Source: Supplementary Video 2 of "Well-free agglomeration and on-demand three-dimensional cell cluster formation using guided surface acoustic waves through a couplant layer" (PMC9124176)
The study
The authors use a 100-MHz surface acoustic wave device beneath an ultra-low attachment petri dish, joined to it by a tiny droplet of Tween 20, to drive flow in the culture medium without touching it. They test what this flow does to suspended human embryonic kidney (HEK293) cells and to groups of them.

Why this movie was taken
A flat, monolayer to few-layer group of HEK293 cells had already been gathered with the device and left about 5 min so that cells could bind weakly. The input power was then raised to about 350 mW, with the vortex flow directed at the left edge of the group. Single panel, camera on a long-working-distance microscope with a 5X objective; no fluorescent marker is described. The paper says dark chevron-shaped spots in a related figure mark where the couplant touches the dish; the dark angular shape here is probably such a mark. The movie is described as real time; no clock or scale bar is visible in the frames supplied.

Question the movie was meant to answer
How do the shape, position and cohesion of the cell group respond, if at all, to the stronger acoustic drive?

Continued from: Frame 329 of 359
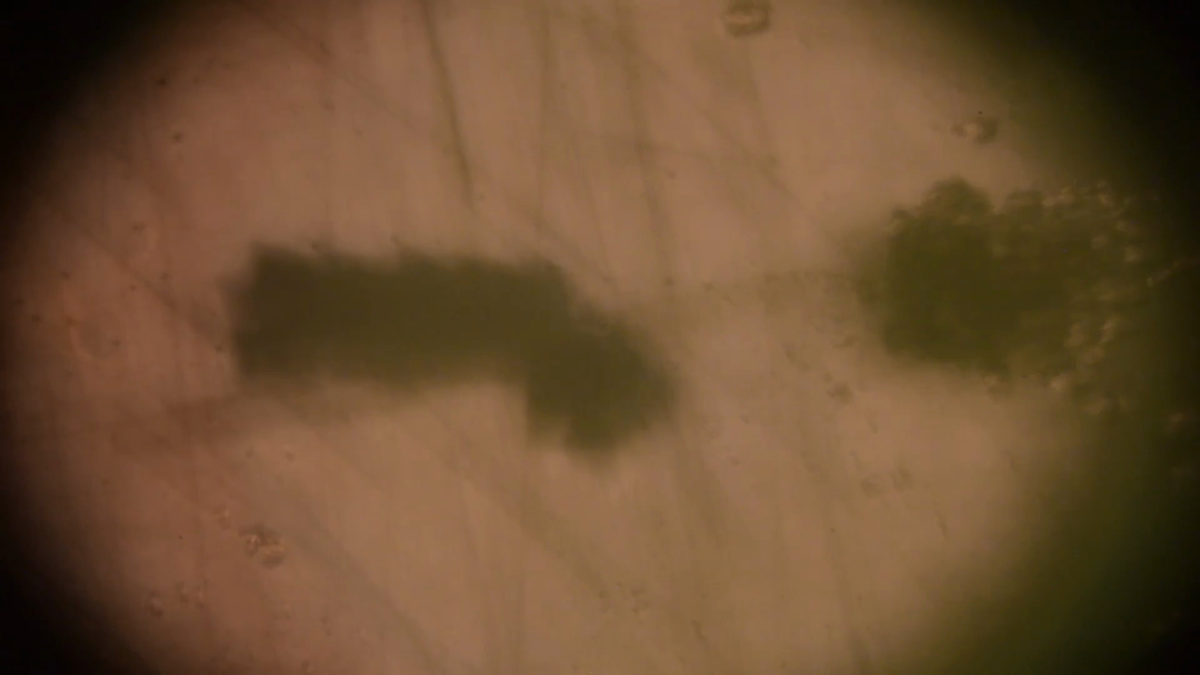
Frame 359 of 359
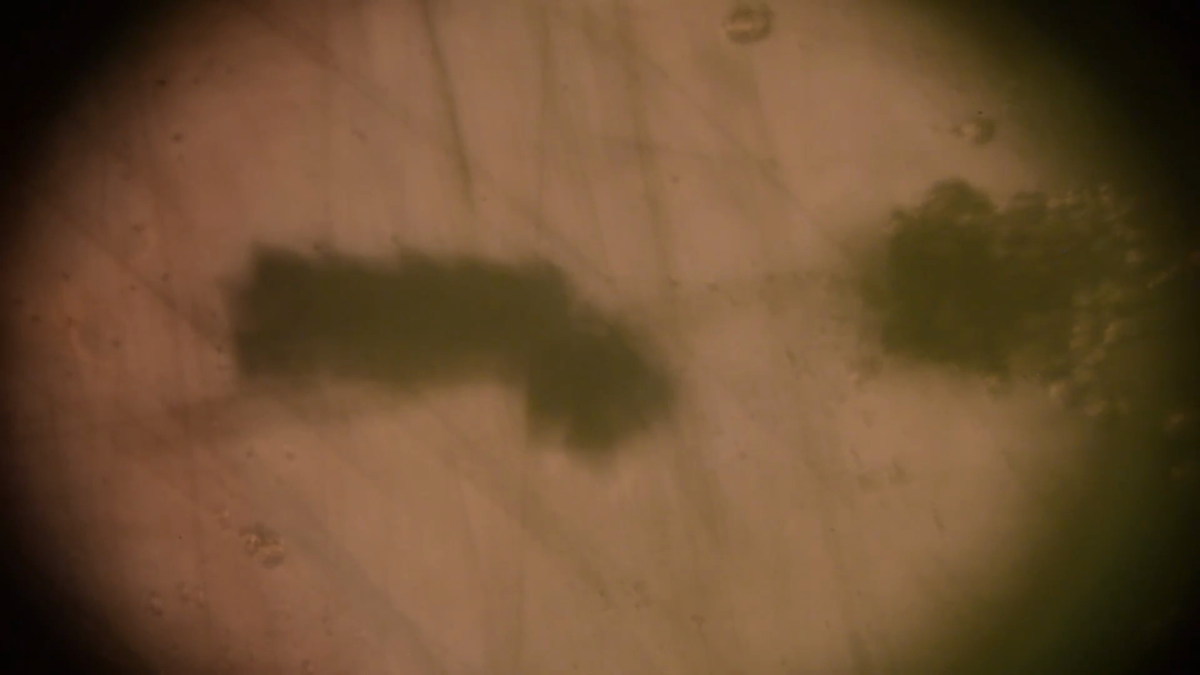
The HEK293 mass ends the movie in a near-steady state, held in place and in one piece while flow continues around it. Its near edge, upper lobe and loose fringe keep almost the same positions. The small cell group below moves closer to the mass and becomes faint near its lower margin, while the one at the upper edge of view creeps inward. The recirculating flow therefore still gathers cells, although this last group has not clearly docked.

The paler, textured zone behind the upper lobe persists without spreading clearly, so cells there are not visibly thinning further, and no group detaches.

Over the whole movie, the drive displaced, folded and thickened a thin raft, captured a clump and stripped off a few weakly joined groups. Most contacts, probably young cadherin bonds, survived. The bumpy outline still argues for mechanical packing; whether these cells would mature into a smooth spheroid needs longer observation, ideally after the flow stops.

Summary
HEK293 cells on this low-attachment dish hold mainly to one another. After about five minutes, their contacts, probably N-cadherin bonds with little actin reinforcement, must resist drag from the acoustic vortex. Without a visible clock, I give times as frames. At frame 1 the cells form a thin, ragged raft with gaps. By frames 46–91, inflow draws loose cells toward it and bends weakly hinged arms against its sides. By frame 130 the near edge has pulled clear of the dark mark and the gaps have filled. Between frames 130 and 194 the sheet folds and rolls into a thicker, rounder mass that turns as it moves away from the mark, while sparse cells beyond drift slowly toward it. Weakly joined groups detach between frames 147 and 194. Between frames 194 and 239 the mass apparently captures the elongated clump and rolls over or pushes the far-side cells. Its near edge then almost stops, but its upper far side keeps creeping outward until about frame 329. By frame 359 it is nearly still and cohesive, with loose cells at its far fringe.

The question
The movie answers this partly. Shape and position respond clearly: the flat raft becomes a compact, darker mass (frames 1, 130, 165), moves away from the mark, widens slightly and then nearly stops (frames 239, 329, 359). Cohesion holds for most cells, though small groups tear off between frames 147 and 194 and the fringe stays loose. In the authors' companion movie, the same device at 92 mW gathers cells into a flat raft without rolling it up, so the stronger drive probably matters. The fixed mark and scratches exclude stage drift, and the speed favours flow over active cell contraction. That movie labels the mark as a dish indicator and puts the couplant centre under the raft's flank, so the mark is not where sound enters. Thickening is inferred from darkening and blur, because there is no side view. The movie cannot show bond strength, viability or a mature spheroid, and lacks a drive-off control. Part of the final mass lies in the dim margin.

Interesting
Groups seem to fail at narrow necks: the spur thins before detaching by frame 194, while the core survives. The first lost group leaves from where a cluster had recently docked. Load sharing among neighbours and contact age could explain these. I am moderately confident. Vary contact time and drive power, and compare shedding with calcium removed or N-cadherin blocked.

The far-side cells drift toward the oncoming mass (frames 91–200), opposite to its motion, and are then covered or pushed outward. I am confident of the drift, less sure of its cause. Opposed inflows along the dish floor would explain it better than cells stuck to the dish. Map flow with beads at several heights, and reverse the jet.

The elongated clump darkens, reopens and then joins the mass, so it probably tumbled or folded reversibly before bonds matured. Whether it bonded is uncertain. Label the clump and raft differently, image them in three dimensions, then switch the drive off: a bonded clump should stay attached, and a bonded fold should not relax.

